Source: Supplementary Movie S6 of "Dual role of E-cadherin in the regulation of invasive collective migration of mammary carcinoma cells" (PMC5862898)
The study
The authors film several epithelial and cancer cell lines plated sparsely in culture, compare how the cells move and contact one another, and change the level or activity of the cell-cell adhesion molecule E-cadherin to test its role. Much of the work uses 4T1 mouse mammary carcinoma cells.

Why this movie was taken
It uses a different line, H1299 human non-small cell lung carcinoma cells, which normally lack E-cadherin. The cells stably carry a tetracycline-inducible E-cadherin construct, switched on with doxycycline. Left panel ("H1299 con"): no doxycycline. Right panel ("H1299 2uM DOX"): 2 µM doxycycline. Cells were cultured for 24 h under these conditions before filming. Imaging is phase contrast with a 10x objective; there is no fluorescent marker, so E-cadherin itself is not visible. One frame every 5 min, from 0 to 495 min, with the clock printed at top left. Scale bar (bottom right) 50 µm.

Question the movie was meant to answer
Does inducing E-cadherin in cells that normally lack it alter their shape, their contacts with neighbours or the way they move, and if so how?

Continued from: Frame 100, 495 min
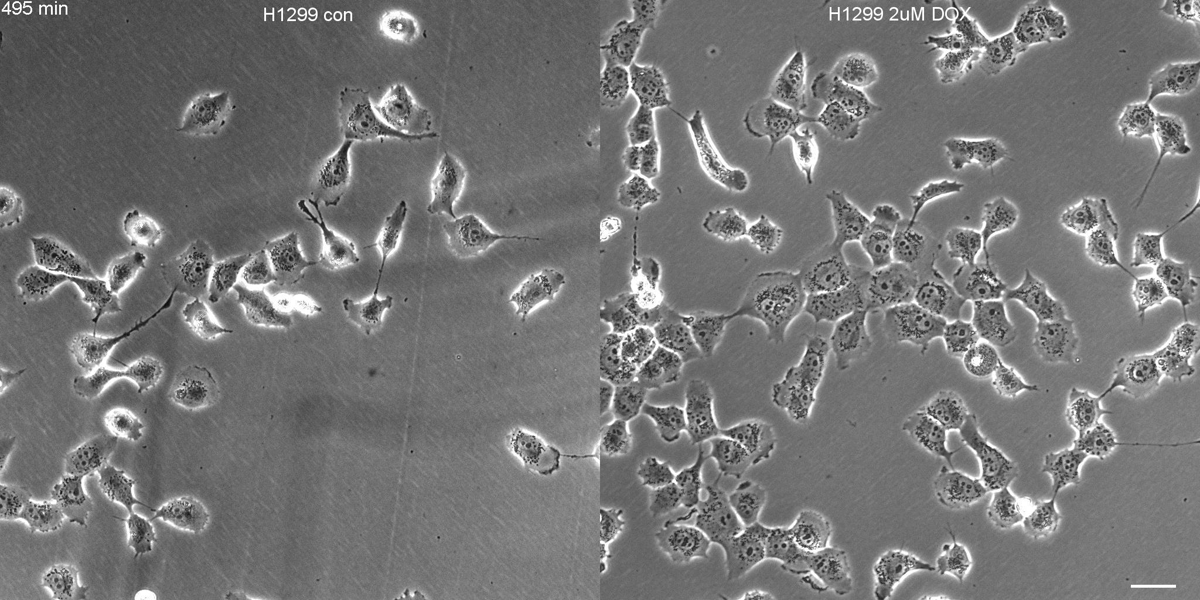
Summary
H1299 cells crawl by pushing out actin-rich ruffling fronts, gripping the substrate and pulling in the rear. Contacts last only if their adhesion withstands the opposing traction of the joined cells. Control cells repeatedly met, built fronts elsewhere and parted: a pair touching by 15 min separated by about 55 min, another's thread broke by 140 min, and a right-hand thread failed by 445 min. They were not strictly solitary: chains without induced E-cadherin formed around 235, 410 and 435 min, one pair stayed joined from the start until about 150 min, and an upper pair linked at 280 min was still joined at 495 min.

Doxycycline-treated cells also ruffled, crawled and divided, but their groups tended to keep or gain members. The upper groups merged into an arc by 100 min, the left and central islands gained a broad connection by about 305 min, and the central island's gap narrowed to a small opening by 380 min. The share of cell area held by the largest connected group grew 1.5- to 2-fold between the first and last thirds of the film, depending on how thin links are counted, while in the control it rose and fell with little lasting gain through most of the film. Adhesion stayed reversible: right-hand links failed by 175 min, and cells left the upper arc by about 245, 350 and 430 min.

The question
The movie answers partly. Doxycycline-treated cells have more extensive and apparently longer-lasting contacts, and their movement is more often sliding and stretching within groups than separation. Compare the central island at 130, 260, 380 and 495 min with the control chains, which reshuffle over the same frames. Shape changes less clearly: grouped treated cells become polygonal and closely fitted, but isolated ones still look like controls. Speed and directional persistence cannot be judged without tracking. The effect fits E-cadherin, but the treated field began more crowded (cells covered about 31% of it, rising to 43%, against 19-21% in the control), and crowding alone builds groups. Each condition has one field, E-cadherin is not imaged, and no doxycycline-treated parental cells control for the drug. That control matters: in two other lung cancer lines, doxycycline at about 2 µM for 24 h raised E-cadherin and lowered vimentin by itself (PMC4747360).

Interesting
Dividing treated cells often stayed beside neighbours, as near 115, 260 and 370 min. E-cadherin junctions may survive mitotic rounding, as dividing cells in other epithelia keep adherens junctions with their neighbours (PMC10729819). My confidence is low, because control cells also divided in contact, near 335, 420 and 475 min. Fluorescent E-cadherin and membrane markers, with attachment scored per division at matched density, would test this.

Both populations drew contacts into long threads. Two control cells recoiled when theirs broke by 445 min, so threads may carry tension and delay separation. The study's own movie legends describe tethers between 4T1 cells that are lost when E-cadherin is depleted, yet uninduced H1299 cells make threads here, so theirs are probably something else: weaker adhesive contacts, retraction fibres or, between daughters, cytokinetic bridges. I am fairly sure of the stretching, less of the composition. Laser cutting, with actin, E- and N-cadherin and midbody markers, would distinguish them.

Several treated cells rounded without a clean division. One beside the upper group blebbed from 90 min and respread as a single cell, and one below the central island stayed round from about 190 to 495 min. An isolated cell round from 140 min formed two lobes at 235 min, then one blebbing mass; two adjoining bodies later lay there, so its daughters probably only overlapped. Its roughly 95 min of rounding matches a control cell that divided at 130 min, so a general mitotic delay is not shown. A drug effect is possible, since doxycycline slows proliferation in some human lines (PMC3669316); confidence is low. Labelled histone and membrane, comparing parental and inducible cells with and without doxycycline, would resolve it.

